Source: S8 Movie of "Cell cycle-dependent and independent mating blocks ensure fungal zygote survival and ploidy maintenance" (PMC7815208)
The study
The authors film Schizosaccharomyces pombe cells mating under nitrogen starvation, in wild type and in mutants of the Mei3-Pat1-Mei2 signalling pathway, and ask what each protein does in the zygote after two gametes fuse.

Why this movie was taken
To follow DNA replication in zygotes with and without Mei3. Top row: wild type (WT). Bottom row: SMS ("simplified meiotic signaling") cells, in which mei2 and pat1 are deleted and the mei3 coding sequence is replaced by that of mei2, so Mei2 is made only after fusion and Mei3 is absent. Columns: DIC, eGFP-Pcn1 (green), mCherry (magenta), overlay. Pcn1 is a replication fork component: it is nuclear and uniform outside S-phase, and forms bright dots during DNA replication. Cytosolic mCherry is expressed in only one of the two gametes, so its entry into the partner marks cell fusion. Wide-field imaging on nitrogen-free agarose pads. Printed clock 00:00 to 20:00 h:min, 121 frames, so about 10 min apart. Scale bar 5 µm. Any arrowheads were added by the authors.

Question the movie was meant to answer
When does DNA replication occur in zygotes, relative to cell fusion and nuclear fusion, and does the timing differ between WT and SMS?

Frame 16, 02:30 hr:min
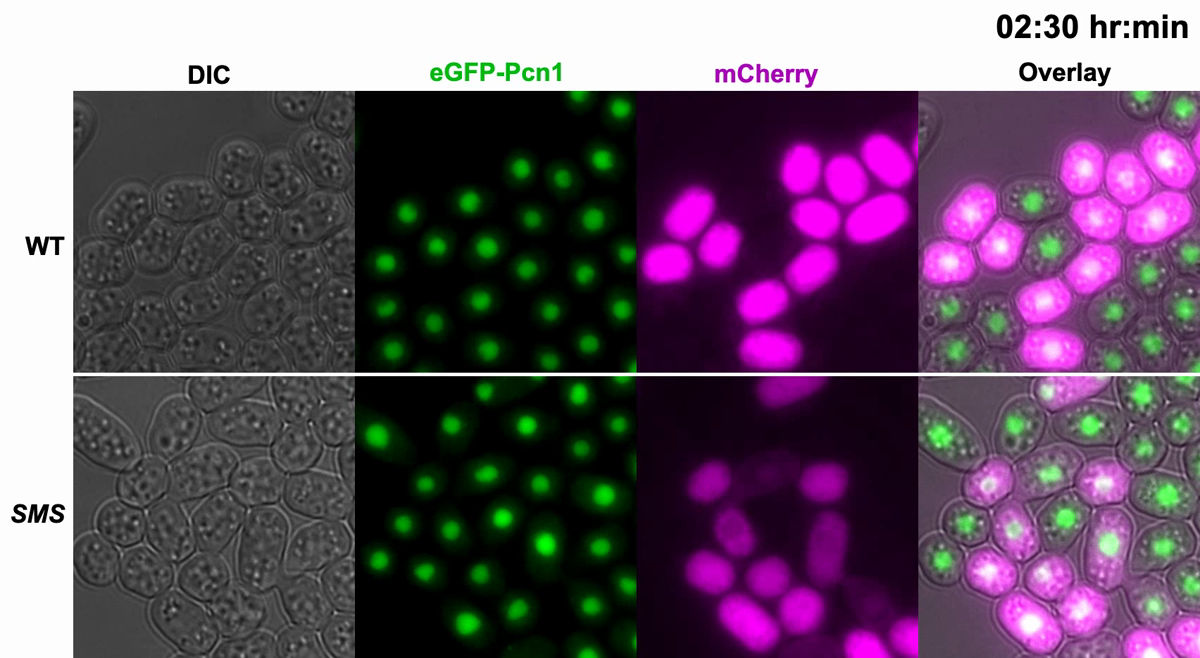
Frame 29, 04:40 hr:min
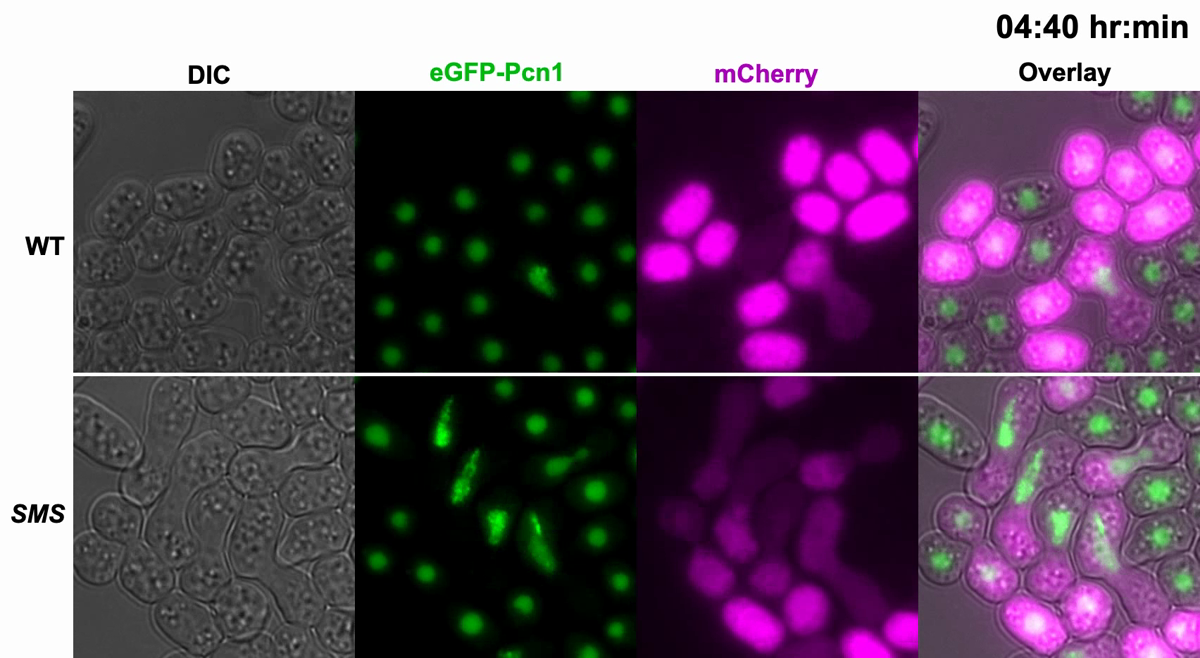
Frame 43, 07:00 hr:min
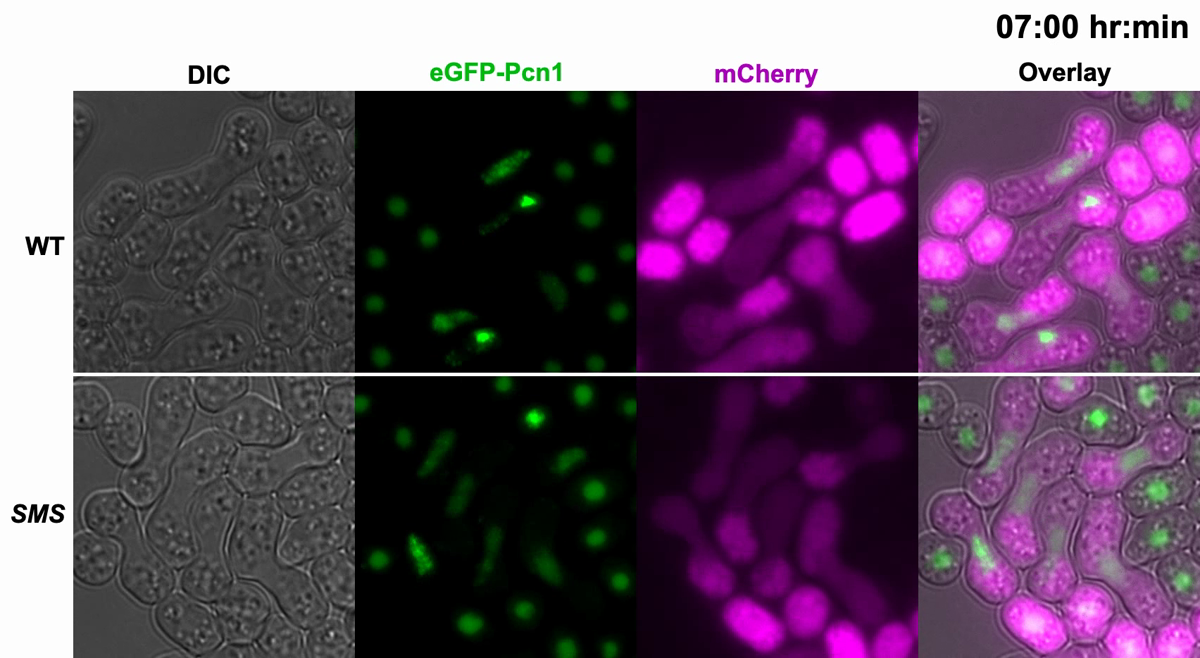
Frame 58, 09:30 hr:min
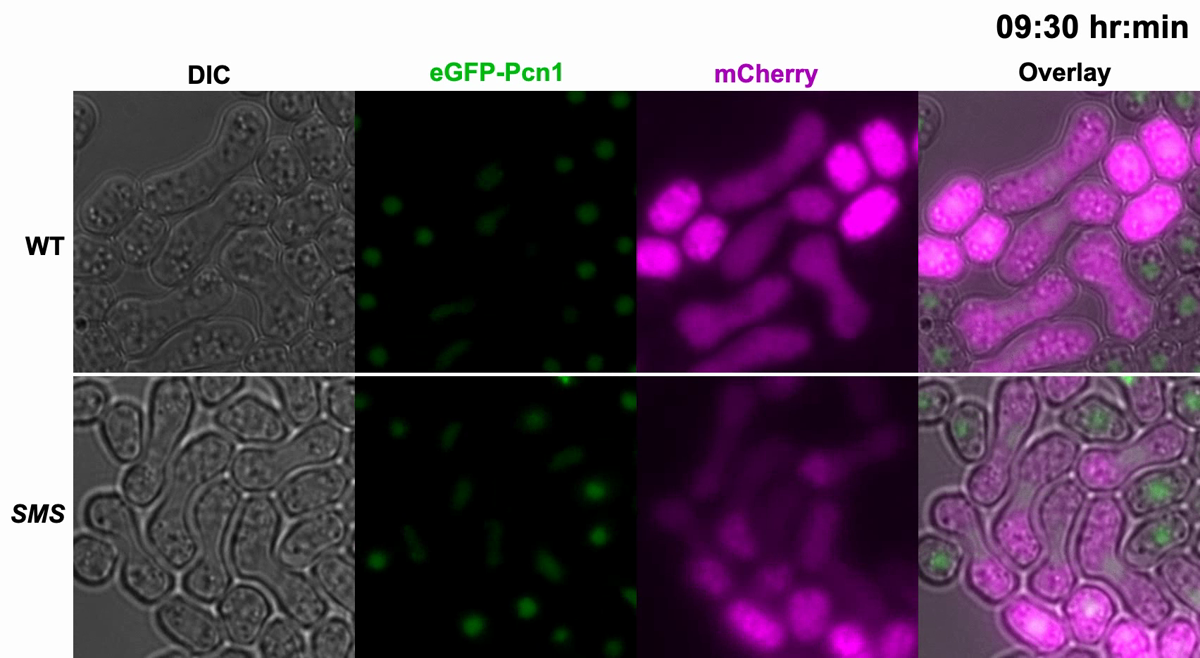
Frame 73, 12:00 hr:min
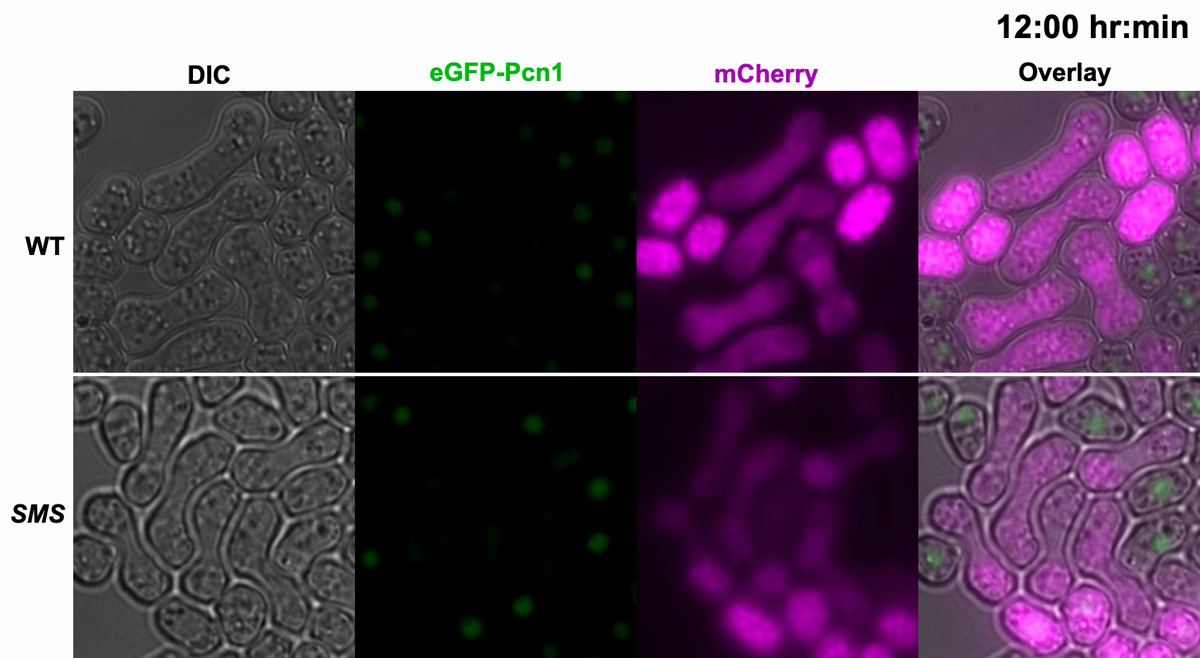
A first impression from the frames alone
An apparently unfused SMS cell goes through an S-phase-like Pcn1 sequence without later dividing. Seen: nuclear Pcn1 brightens at about 06:40, stays patchy to about 09:00, shows one bright end at about 09:20, then becomes smooth; the nucleus stays single and visible for hours and no mCherry appears. This lasts about as long as, or somewhat longer than, zygotic S-phase and ends the same way. The flare starts about 10 min after the adjacent upper-edge zygote mixes its cytoplasm (06:30). Inference: leaky mei2 expression from the mei3 locus without Pat1 could trigger haploid premeiotic S-phase; other options are late mitotic S-phase, or a brief fusion or leak too small to see in the dim SMS mCherry. The coincidence with the neighbour may be chance.

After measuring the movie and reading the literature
A starved, unmated yeast cell copies its DNA
One unmated mutant yeast cell goes through what looks like DNA replication, but unmated normal cells and cells with no Mei2 can do the same, so a late ordinary cell cycle under starvation is more likely than meiosis started by leaky Mei2, which was not tested directly.

What could not be tested comes first: there is no Mei2 reporter, no DNA measurement and no unmated SMS control, and the key event is one cell. The cause below is inferred.

The observation is real. One large mCherry-negative SMS cell keeps a smooth Pcn1 nucleus until 06:30, brightens to saturation at 06:40, becomes patchy, shows one bright end near 09:00-09:20 and is smooth by about 10:10. Its nuclear unevenness rises from about 1.1 to 1.3-1.8, while three unfused neighbours stay at 1.05-1.17. Of 14 tracked nuclei in that panel it was the only riser outside the zygotes. Its mCherry stays at background while the touching zygote's doubles. Only the h- parent carries mCherry, so this is an h+ cell with no sign of fusion. It looks like an S-phase.

Leaky Mei2 is not needed for such an event. Three apparently unfused cells elsewhere do the same: one wild type and one mei2-delta cell in S9, and one mei3-delta mei2-delta pmei3:puc1 cell in S11. Two of these three lack mei2. Each has a limit: S9 and S11 carry no fusion marker, the mei2-delta cell is partly cropped at first, and the puc1 construct might itself leak. The SMS cell also does not behave meiotically: its nucleus stays round where SMS zygotes' are elongated, and it makes no spores.

The link to the neighbour's fusion is probably chance, since SMS zygotes need 91 +/- 23 min from fusion to foci.

Several measurements go against an entirely ordinary reading. All three comparison cells divided some 3-5 hours after their foci ended; this cell did not divide in about 10 hours. Its S-phase was slower and started about four to five hours later in the movie. None was found among 28 tracked mei3-delta mei2-delta nuclei in S9, and equal frequency with and without Mei2 was not shown. Another unfused SMS cell, however, stayed undivided for over 17 hours before dividing, so a long undivided period occurs here without visible foci. Stalled replication, and leaky Mei2 at about 8%, remain open.

The paper already reports a Pcn1-focus S-phase in starved haploids before their last division (Fig 3E,F) and small 2C shoulders among gametes (S3 Fig). What is left as new is one late, slow case in an SMS cell. Practical point: in these movies Pcn1 foci alone do not identify a zygote.

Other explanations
1. Leaky mei2 from the mei3 locus causing haploid premeiotic S-phase (about 8%). For: no Pat1 in SMS; T slow and undivided, unlike 3 of 3 comparison cells. Against: same sequence in 2 cells without mei2; no elongated nucleus, nuclear division or spores in T; pmei3 is post-fusion according to the paper. Not directly tested.
2. Brief fusion or leak with the adjacent zygote (about 3%). For: T flares about 10 min after that zygote mixes. Against: no mCherry rise (about 2 units, roughly 10% of the zygote's rise, would show); no neck; SMS zygotes need 91 +/- 23 min from fusion to foci and that zygote shows foci only around frames 52-57.
3. Stalled forks, damage or repair foci without complete replication (about 9%). For: slow, never divides. Against: orderly sequence ending smooth. DNA not measured.
4. Diploid or otherwise abnormal cell (about 4%). For: T is large with a bright nucleus beforehand. Not testable.
5. Imaging artefact (about 1%). Neighbours in the same frames stay smooth.

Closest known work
PMC7815208 (source, opened) is nearest: Fig 3E,F shows a Pcn1-focus S-phase in starved haploid WT and mei2-delta cells before their last division. Same marker and process. Left as new: one such event in an SMS cell, late, slow and without later division (n = 1). PMC9820488 (opened, passages): starved fission yeast divide twice then arrest in G1; igo1-delta or autophagy mutants divide once and arrest mainly in G2. Same theme, population DNA content, not SMS. PMC5440044 (opened, passages): chromatin-bound PCNA rises in S-phase and declines towards its end; no mating or starvation. PMC8061692, PMC6170507, PMC3673945 (search openings only, not opened): zygotic meiosis, Mei2 and premeiotic S-phase, twin meiosis in zygotes; the openings do not describe S-phase in unfused SMS gametes.

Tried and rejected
Three automatic granularity searches were dominated by bleaching, drift and edges. The brightness census recovered T, zygotes and the comparison cells but lost many nuclei (S9 mei3-delta: only 9 of 33 tracked), so no frequencies are compared between strains. Candidates rejected after inspection: S11 mei3-delta mei2-delta (a fusing pair); S9 mei4-delta (a poorly resolved fading cell and a track that switched); S8 WT nuclei (one smooth, one a fusing pair); S10 risers (the annotated zygote); a S9 mei3-delta mei2-delta granular nucleus (a fused pair). Pcn1 intensity as ploidy proxy: unusable, it falls in T after the event. Nuclear motion: not clearly different from zygotes, not used. Tracks n5 and n6 jumped and were discarded.

